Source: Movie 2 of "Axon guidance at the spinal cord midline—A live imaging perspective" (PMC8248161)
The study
The authors culture intact spinal cords from chicken embryos and film individual axons of dI1 commissural neurons at the floor plate, the ventral midline structure that serves as their intermediate target.

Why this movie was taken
It is part of the basic description of the intact-cord culture, with no gene knockdown. Embryos were electroporated on one side at HH17-18; cords were dissected about a day later (HH22), embedded ventral side down in agarose and imaged on an inverted spinning disk microscope. Math1-driven, membrane-bound (farnesylated) tdTomato marks dI1 neurons, shown in black on a light background. Single panel: maximum projections of deconvolved z-stacks taken every 15 min over an 8 h segment, with a printed clock in hours. At several time points 3D rotations of the stack are shown with text labels, so not every frame change is a time step. Black dashed marks: floor plate boundaries; orange: midline. Rostral is up. Scale bar 20 µm.

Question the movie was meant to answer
How do individual dI1 axons and their growth cones behave over time in and around the floor plate, and what is their arrangement in 3D?

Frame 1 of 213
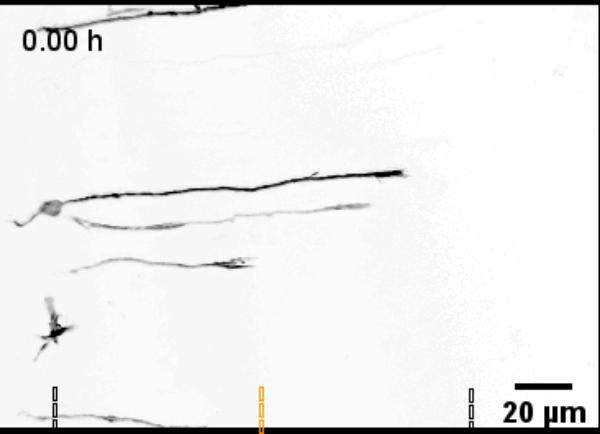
Commissural dI1 neurons are born in the dorsal spinal cord and send axons ventrally to the floor plate, an intermediate target they must enter, cross and leave. Other work shows that floor plate cells first attract these axons with cues such as netrin and Shh and support entry through adhesion molecules. As the axons cross, their growth cones become sensitive to repellents such as Slits, which drives them out; on the far side, Shh and Wnt gradients steer them rostrally. Fixed tissue shows only snapshots of this, so the intact, unperturbed culture asks how each growth cone moves, changes shape and sits in depth.

Because only one side expresses Math1-driven farnesylated tdTomato, the labelled axons all come from that side and their membranes stand out singly. They are at staggered stages. One growth cone spreads several processes at the entry border, one has a frayed tip at the midline, and two slender tips lie beyond it, the leader about 25 µm short of the exit border. Their straight shafts suggest direct crossing. None of the strongly labelled axons has yet visibly turned rostrally. The rounded swelling at the entry border may be a cell body or an axonal enlargement; this projection cannot tell.

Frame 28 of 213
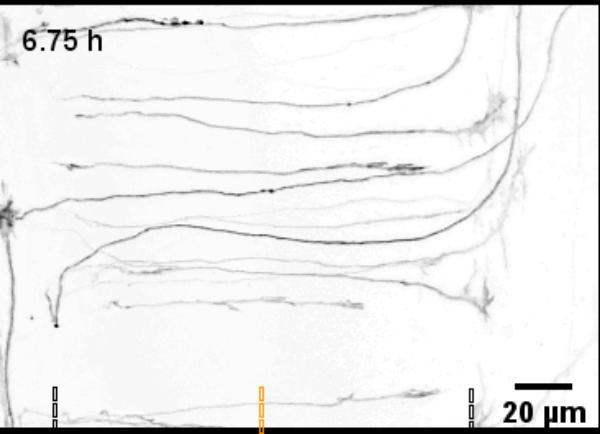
Successive dI1 axons enter, cross and leave the floor plate, and their growth cones change form with position. The cone that was spreading processes at the entry border extended rostrally along it, then crossed as a slim tip at about 35–45 µm/h, reaching the exit by 4.75 h and spreading into a rostral turn by 5 h. Its shaft keeps the entry bend, recording its route.

At the exit, cones broaden and extend filopodia. The former midline cone broadened there at 4.5 h, barely advanced for over an hour, then turned rostrally. Such pausing probably reflects sampling of repellents and rostrocaudal gradients. One late cone still splays at the border after veering slightly caudally, so its final direction is unsettled.

Crossing is not assured. The rostralmost strong axon passed the midline by about 30 µm at 2 h, then became beaded and withdrew to about 20 µm short of it by 6.75 h, while a weaker neighbour passed it. Outside the entry border, a large cone grew rostrally from about 5.25 h at roughly 40 µm/h without entering. Only this side is labelled, so it is probably an ipsilaterally projecting dI1 axon, a class that also grows rostrally in chick (PMC2704203).

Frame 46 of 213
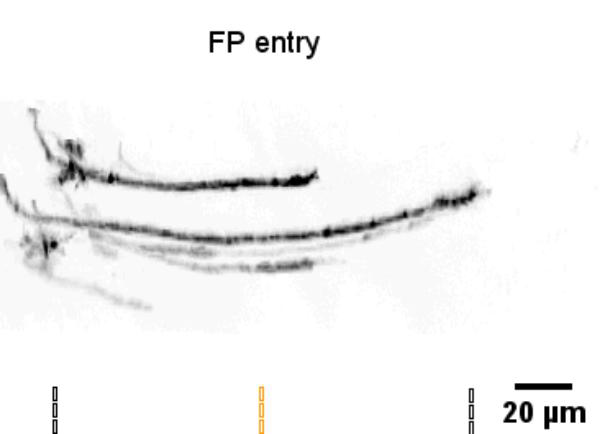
Axons entering the floor plate bend out of their dorsoventral path into a shallow, ventrally bowed arc, which the flat projection hid. With the stack from 1 h tilted toward a cross-sectional view, two shafts descend steeply outside the entry border and then turn toward the midline. Ventral is inferred from that approach. This is a return to an earlier time, so the axons have not retracted, and their convergence is foreshortening rather than bundling. The arc probably follows the basal side of the floor plate, where commissural axons are known to run between the floor plate cell bodies and the basal lamina (PMC7775108).

The newly arriving cones, one splayed at the border and a pair farther rostrally that appeared after 0 h, also send processes through depth, although axial blur exaggerates this. Such spreading probably lets them probe floor plate cells before committing. The cones already crossing stay slim and aligned with their shafts, consistent with confinement between cells.

Before the replay, between 6.75 and 8 h, followers kept advancing and the rostral exit cone extended rostrally, while the caudal one still splayed. The ipsilateral cone left the field rostrally, and new cones fanned at the entry border.

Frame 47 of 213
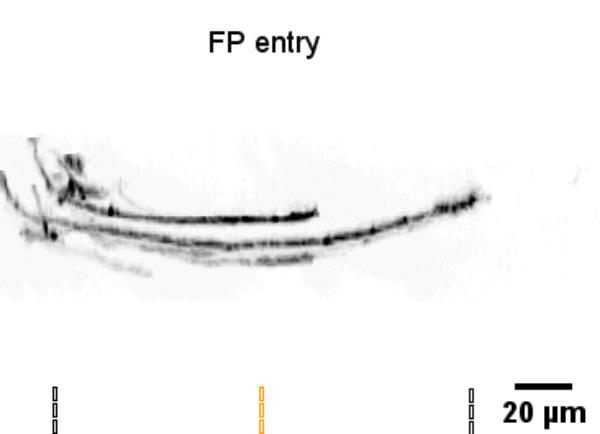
No growth occurs here: this is the same stack from 1 h turned closer to cross-section, and it strengthens the case that these axons share one curved route through the floor plate. The rostrocaudal spacing between the two strongest crossing axons shrinks by about half, while the leader keeps its bow, dipping toward the midline and rising toward the exit. The curvature is therefore mostly in depth. Axons that enter at different rostrocaudal levels probably follow a common thin layer, set by floor plate architecture rather than by contact with each other.

The pair of entry cones now separates from the crossing shaft it seemed to overlap, and lies dorsal to it. Its two cones sit at different heights, roughly 10 µm apart, so neighbours that arrive together do not yet share one depth. Their processes also reach toward the midline, so each is probably sampling in several directions. The splayed border cone now shows a steep process or shaft above it, consistent with a dorsal approach, though this view cannot distinguish the two.

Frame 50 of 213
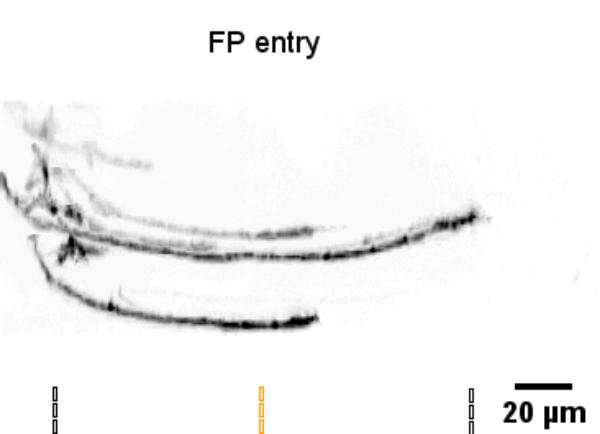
No axon grows here. The same stack from 1 h turns through edge-on and tilts the other way, and it supports the idea of a common crossing layer. Seen edge-on, the two strongest axons nearly superimpose, within a few micrometres of each other around the midline. As the stack tilts past this, they separate again in reversed rostrocaudal order, so they share a depth without being bundled. The likeliest reason is that floor plate cells restrict crossing to a thin basal zone, although these views do not show those cells.

Weakly labelled axons resolve beside the leader with similar curves, one ending about 20 µm past the midline and another short of it, so the route is not peculiar to the brightest axons.

Even edge-on, one cone of the entry pair stays about 10 µm dorsal to the other, and the splayed border cone keeps a steep process about 14 µm tall, so the arriving axons really extend in depth. Entry probably involves probing above the crossing layer before axons settle into it.

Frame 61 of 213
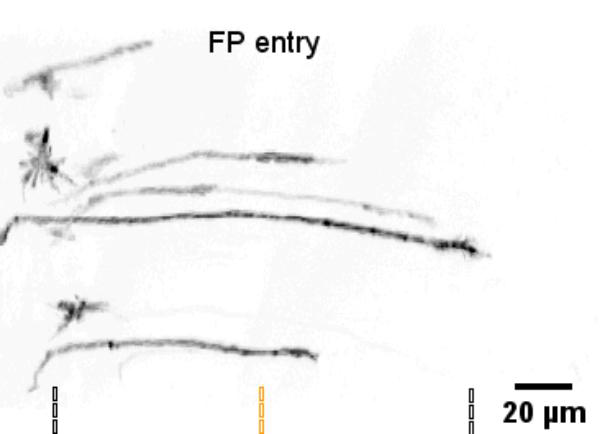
Nothing grows here: the same stack from 1 h turns on through a face view and tilts the other way, apparently now seen from the opposite side, and it settles that the axons' arc is in depth. The crossing axons run nearly straight face-on, then bow in the opposite sense, with the entry shafts now bending the other way too. The two strongest axons open to about 60 µm apart along the cord, so each crosses independently despite sharing a layer.

The splayed border cone radiates processes over roughly 25 µm along the border as well as through depth, a form suited to sampling many floor plate cells before turning in. The pair of entry cones closes up and overlaps as the view turns, which confirms that the two lie at different depths. They had already been advancing separately face-on, so they are probably two axons.

The weak axon ending short of the midline has a fainter process continuing to about 15 µm from the exit. This is probably a second axon, so local following between neighbours remains possible.

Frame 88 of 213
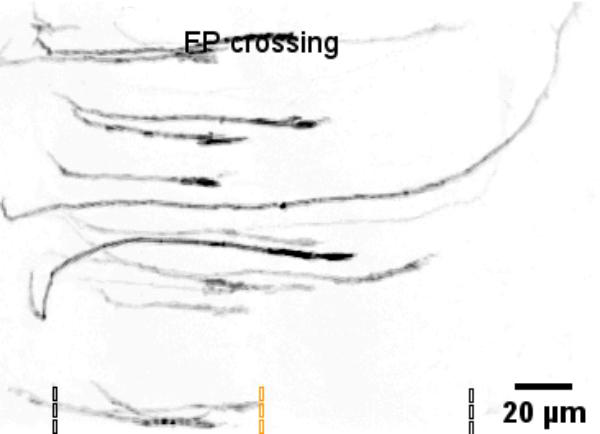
Axons now enter the floor plate in succession while the leader leaves it. After the early stack finishes turning, growth resumes from 1 h. The leader's cone, frayed at the exit border, advances about 25 µm by 2 h as it bends rostrally, then about 45 µm in the next hour. Slower growth through the turn fits a cone sampling new guidance cues, probably exit repellents and Shh and Wnt gradients. A weak follower also turns rostrally, closer to the border, so it is not simply tracing the leader.

The splayed border cone has committed, becoming a slim tip that crosses at about 40 µm/h. Its shaft keeps a hairpin at the spot where the cone sat at 0 h, so the axon probably arrived there and ran rostrally before turning in. The pair of entry cones advances at about 30 and 20 µm/h on separate shafts that converge near entry, so they are probably two axons, though branches of one remain possible.

The rostralmost strong cone loses ground. About 30 µm past the midline at 2 h, it withdraws to about 12 µm past it by 3.5 h, while a faint process extends beyond it toward the exit. It has probably stalled, for a reason the frames do not show.

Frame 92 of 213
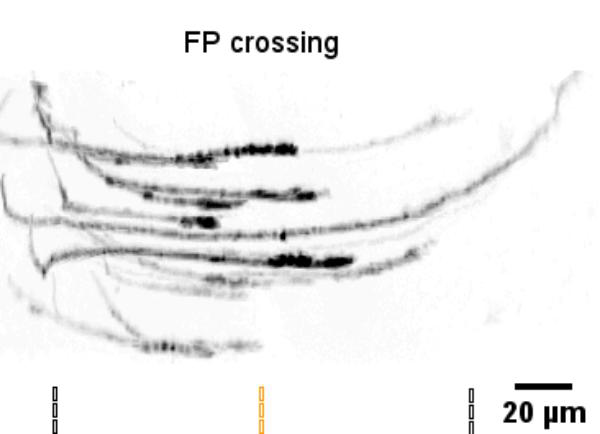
No axon grows here: the same stack, from 3.5 h, turns toward cross-section. The axons now in transit use the same shallow ventral arc as the early ones. Axon spacing along the cord shrinks by about half, yet the leader's segment beyond the exit shortens only by about a quarter, so it probably climbs dorsally while turning rostrally. Near entry, one midway cone's shaft rises almost vertically, showing a sharp turn from dorsoventral descent into crossing.

Cones inside the floor plate are slim along the cord but thicken as the view turns, so they may be deeper than they are broad, although axial blur contributes. They still lack the wide spread seen at entry, which fits confinement in a thin layer. Most of the beading that appears on them is probably slice spacing, but the withdrawing rostralmost axon is also beaded face-on, so its beads are probably real.

The hairpin's outer limb lengthens as its inner limb flattens, so it is probably the axon's descent followed by a rostral run along the border.

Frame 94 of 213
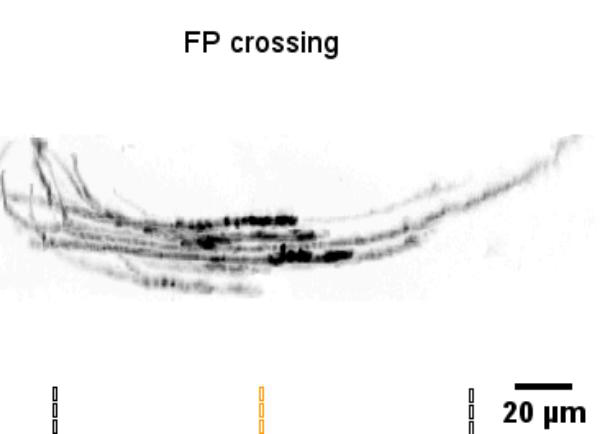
No axon grows here: every tip keeps its mediolateral position while the stack from 3.5 h turns closer to cross-section. The cones in transit share one thin ventral layer whatever their rostrocaudal level. The most rostral and most caudal cones close from about 70 to 25 µm apart, and some of the remaining gap is still rostrocaudal spacing. Cones now overlapping near the midline are therefore not bundling. The small upright prong on the strongest cone is a spot on the leader's shaft behind it, not a new filopodium.

Entry and exit keep their height as rostrocaudal distances collapse. Several shafts still descend steeply at or just inside the entry border, and the leader still rises about 40 µm beyond the midline in this view, supporting a dorsal climb at exit, although part of that rise is its rostral turn seen obliquely. The hairpin's outer limb persists while its inner limb flattens, strengthening the reading of descent, rostral run, then crossing. Floor plate architecture, probably its basal surface, would explain this common route.

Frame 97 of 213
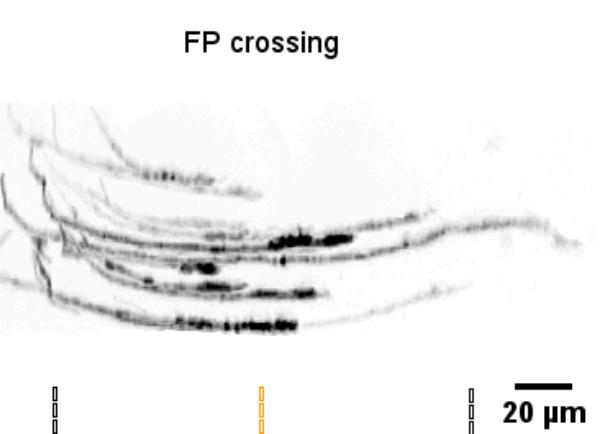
No axon grows here: the stack from 3.5 h passes through edge-on and tilts the other way, confirming that the axons in transit share one thin crossing layer. Edge-on, every labelled cone near the midline falls within roughly 7 µm of depth. They then separate in reversed rostrocaudal order, the outermost about 45 µm apart in this view, so each crosses on its own path. Floor plate architecture, probably a basal zone, would explain this better than bundling.

The strongest cone carries a short spike on its dorsal side, clear of the leader's spot. This is probably a filopodium reaching toward the floor plate cell bodies, so some probing may continue during crossing.

Entry shafts still drop steeply edge-on, some meeting the layer 10–25 µm inside the border, so the turn into crossing is not fixed at the border itself. The weak caudal signal now resolves into two tips, probably two axons with separate approaches.

The leader's dorsal climb persists edge-on, at about 30 µm within this stack, while its end bends the opposite way after the tilt, separating climb from rostral turn.

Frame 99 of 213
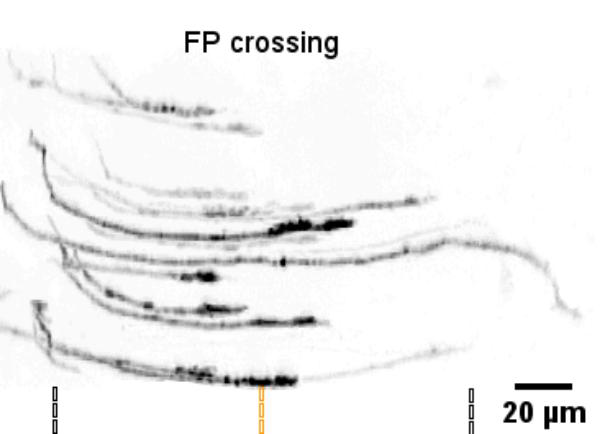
No axon grows here: every tip keeps its mediolateral position while the stack from 3.5 h tilts further past edge-on. The turn separates axons that cross independently from those that may travel together. The outermost cones roughly double their spacing, to about 95 µm, confirming separate rostrocaudal routes within one depth layer.

Contacts look more local. Three cones near the midline resolve onto separate shafts. These appear to converge just inside the entry border, but the tilt mixes descent with rostrocaudal position, so a shared entry point is not shown. The rostralmost strong cone still lines up with the faint process that reached the exit over the previous hour, after this cone began to withdraw. That process is either a later, weakly labelled axon overtaking it or the cone's own thin extension. A second, trailing tip lies only about 4 µm aside, so local following remains plausible.

The leader's rostral turn opens to about 25 µm, steepening beyond the exit border, although this view adds its dorsal climb to the turn.

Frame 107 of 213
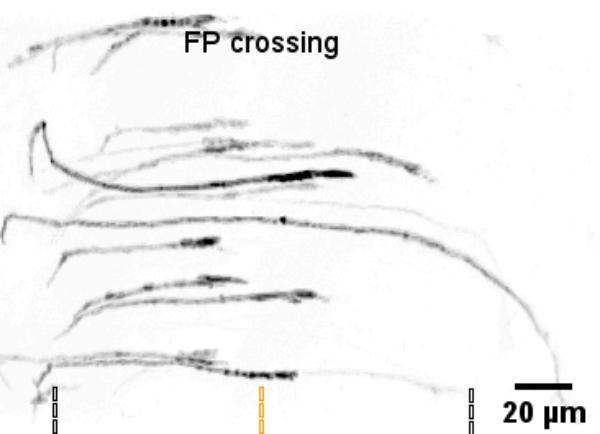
No axon grows here: tips hold their mediolateral positions while the stack from 3.5 h passes face-on and tilts the other way. The axons steer in two separate planes: entry shafts nearly vanish face-on and bend oppositely afterward, so they are mostly dorsoventral descents, while crossing paths run almost straight. The hairpin's outer limb behaves likewise, but its inner limb remains as a real rostral run of roughly 20 µm, confirming descent, border turn, then crossing.

Face-on, the leader's exit is one smooth rostral arc. Gradual turning suits graded guidance, probably Shh and Wnt, though no cue is visible. Of the three cones near the midline, one enters about 15–20 µm from the others, and only two stay close.

The rostralmost strong cone remains collinear with the faint process at both tilts, so they are truly adjacent or continuous. Because that process advanced while this cone withdrew, it may be a weak axon that overtook it, or the cone's own thin extension.

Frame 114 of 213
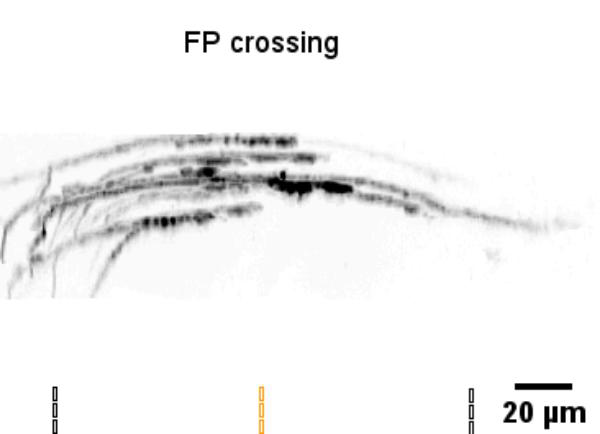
No axon grows here: tips keep their mediolateral positions while the stack from 3.5 h passes edge-on from the opposite side. The crossing axons again collapse into one shallow ventral arc and then separate in reversed rostrocaudal order, so the shared thin layer holds from both viewing directions. Floor plate architecture remains the likeliest constraint.

Access to that layer varies more than its depth. Entry shafts bend into it from roughly 15 µm outside the border to 25 µm inside. Axons therefore probably settle at a preferred depth without needing one fixed turning point.

The strongest cone's dorsal spike returns in this opposite view, and the cone measures about 4–5 µm in depth but only about 2 µm along the cord. Its diffuse fringe may be axial blur, but blur alone does not explain the spike. The cone is probably flattened into the transverse plane and probing dorsally; other recordings from this culture show such filopodia more clearly. The leader's 30 µm climb is a minimum, because its end and several entry shafts run into the dorsal limit of the stack.

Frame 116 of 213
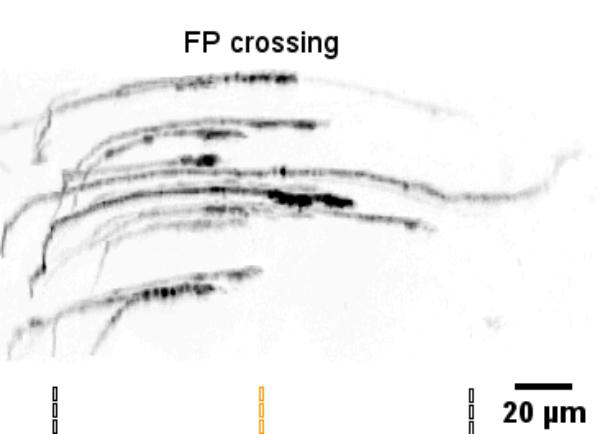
No axon grows here: tips keep their mediolateral positions as the stack from 3.5 h tilts further from edge-on. Most neighbours separate, confirming that a shared depth layer holds mainly independent routes. The outermost cones open from about 28 to 75 µm apart, and the spot on the leader's shaft now clears the strongest cone by roughly 10 µm.

Two pairs stay close, so contact is possible. The two caudal axons descend at different points, one well inside the entry border, yet meet and run within several micrometres, one tip leading by about 15 µm. The thin process ahead of the strongest cone is offset to its caudal side: it is the end of the axon that was already at the midline at 0 h, not the cone's own extension. Local following along such neighbours is plausible but unproven.

The leader's end swings rostrally again while its proximal segment beyond the midline still slopes dorsally, consistent with climbing and turning overlapping at exit.

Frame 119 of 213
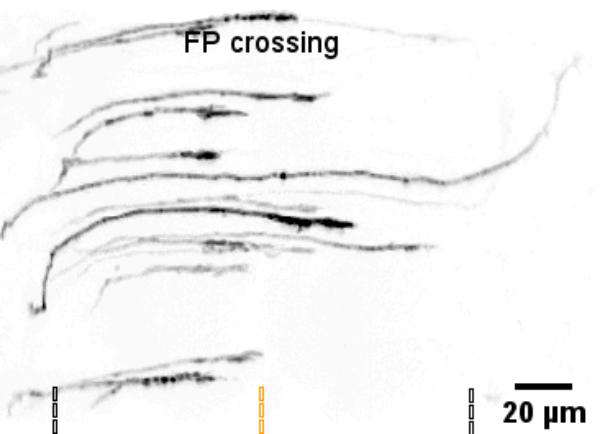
No axon grows here: every tip keeps its mediolateral position as the stack from 3.5 h turns back toward face-on. The turn distinguishes neighbours that merely overlapped from axons that truly run close. The outermost cones open from about 75 to 125 µm apart, and the former midline axon ahead of the strongest cone traces back along its own shaft, about 6 µm caudal to that cone. Following therefore remains possible but is not required. The caudal pair stays within about 6–8 µm, close enough for filopodial contact, although none is resolved.

The strongest axon's outer limb almost vanishes while its inner limb lengthens to nearly 20 µm, again supporting descent, a rostral run along the border, then crossing.

Beyond the midline, a weak follower resolves caudal to the leader and bends rostrally close to the border, whereas the leader makes a wider arc. Each axon probably reads exit cues for itself rather than copying a pioneer's path.

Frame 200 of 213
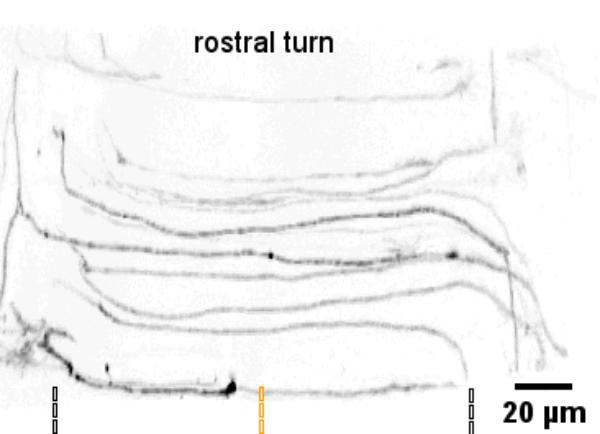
Axons that were midway across at 3.5 h complete crossing, spread at the exit and turn rostrally as growth runs on to 8 h. In the stack from 5.5 h, the strongest cone spans about 18 µm along the cord but, edge-on, only about 7–9 µm in depth, part of which is blur. Exit cones therefore flatten into the longitudinal plane, a form suited to comparing rostral and caudal cues. Their pauses differ: the strongest cone turned within about 15 min of reaching the border, while a more rostral one splayed from 5.5 to about 6.75 h before turning. Each probably responds separately.

The rostralmost strong axon failed to cross. Its beaded tip withdrew to about 20 µm short of the midline by 6.75 h and recovered only about 10 µm by 8 h, while a weaker neighbour passed it closely and reached the exit. Outside the entry border, the cone of a probably ipsilateral dI1 axon grew rostrally without entering.

In the 8 h stack, crossing shafts still occupy a thin ventral layer that climbs toward the exit. One splayed cone about 25 µm before the exit sends processes dorsally, perhaps sampling before leaving. Caudal cones remain fanned at the border without a clear rostral turn.

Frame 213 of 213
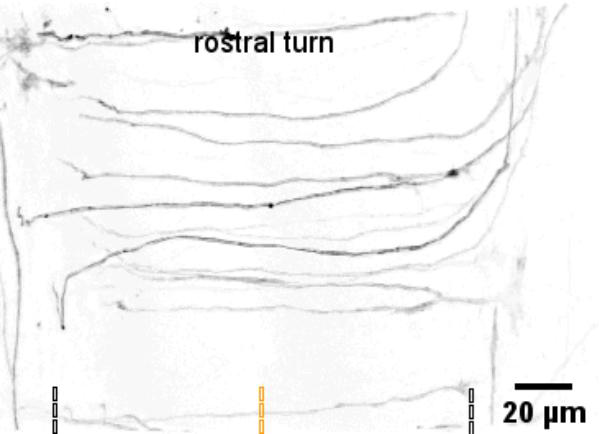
No axon grows here: the stack from 8 h turns through edge-on to face-on, and the finished routes separate cleanly. Edge-on, the crossing shafts again collapse into one shallow arc that climbs dorsally toward the exit, while face-on they bend rostrally, so climb and turn are distinct but overlapping components of steering.

Face-on, one rostral axon curves gradually, beginning about 35 µm inside the exit border. Others start nearer the border and run rostrally 15–30 µm beyond it. Rostral bias can therefore begin before exit, consistent with graded Shh or Wnt cues, though none is visible.

The splayed cone narrows face-on apart from a thin caudal filopodium, so most of its processes extend in depth. It lies against the leader's shaft in both views, making contact plausible. Fanned cones at the entry border show recruitment continuing, while the stalled rostralmost axon still ends in a dense swelling short of the midline. The long longitudinal axon outside the entry border stays clear of the leader's entry shaft face-on. It grew rostrally past that shaft without entering, so it probably belongs to an ipsilaterally projecting dI1 neuron (PMC2704203).

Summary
DI1 commissural axons treat the floor plate as an intermediate target: they descend, cross, leave and turn rostrally. Other work attributes this to attraction followed by Slit repulsion at exit and Shh and Wnt gradients (PMC10617602); none of these was visible here. At 0 h the labelled axons were staggered, from a cone splayed at the entry border to a leader about 25 µm short of the exit. The leader's frayed cone was at the exit by 1 h, advanced about 25 µm by 2 h while bending rostrally, then about 45 µm by 3 h. The splayed entry cone ran rostrally along the border, crossed as a slim tip at about 35–45 µm/h, reached the exit by 4.75 h and was turning by 5 h. The former midline cone broadened at the exit at 4.5 h, barely advanced for over an hour, then turned. One strong axon failed: it passed the midline by about 30 µm at 2 h, then became beaded and withdrew to about 20 µm short of it by 6.75 h. By 8 h most other early axons had crossed and many had turned rostrally, while new cones were still arriving.

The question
The movie answers this clearly for visible behaviour and 3D arrangement, but not for mechanism. Axons advance individually; their cones are often splayed at entry, slim along the cord while crossing and broad at exit (frames 1, 28, 88). In 3D, the strongest crossing cone was deeper than it was broad and carried a dorsal spike (95, 113), whereas at 5.5 h it spread about 18 µm along the cord but only 7–9 µm in depth (131, 140, 148). Cones thus change their plane of spread at exit. Stacks from 1, 3.5, 5.5 and 8 h show a steep descent, a shared shallow ventral arc and a dorsal climb toward the exit; frame 213 separates this climb from the rostral turn. Depth detail is limited by axial blur and the stack's dorsal limit. Floor plate cells are unlabelled, so confinement to a basal layer is inferred. The final direction of some late caudal cones remained unsettled.

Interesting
1. One axon ran roughly 20 µm rostrally along the entry border before crossing, and its shaft kept that bend (frames 107, 119, 213). Axons may sense rostrocaudal information before crossing, or simply search for an entry site. The route is fairly certain, its cause is not. Measure run direction in many axons, with and without Shh or Wnt perturbation.

2. One axon began curving rostrally about 35 µm before the exit border (213). Rostral steering may start inside the floor plate, whereas rodent axons are reported to turn only after leaving it unless Shisa2 is lost (PMC5779225). The path is clear, but generality is uncertain. Map where turning begins in many axons, then disrupt Wnt or Shh signalling.

3. The rostralmost strong axon stalled and withdrew about 50 µm while a weaker neighbour passed within a few micrometres and crossed (frames 9, 28, 33). A nearby axon can therefore cross where another fails, although other close neighbours (116, 119, 213) leave local following possible. The withdrawal is clear; repulsion, failed adhesion and imaging damage remain possible causes. Count such withdrawals in many cords, and vary light dose.

4. A large cone grew rostrally outside the entry border at roughly 40 µm/h without entering (frames 22–32). It was probably an ipsilateral dI1 axon, a class known in chick (PMC2704203), and shows that labelled axons near the floor plate need not be commissural. Trace such axons back to their cell bodies.

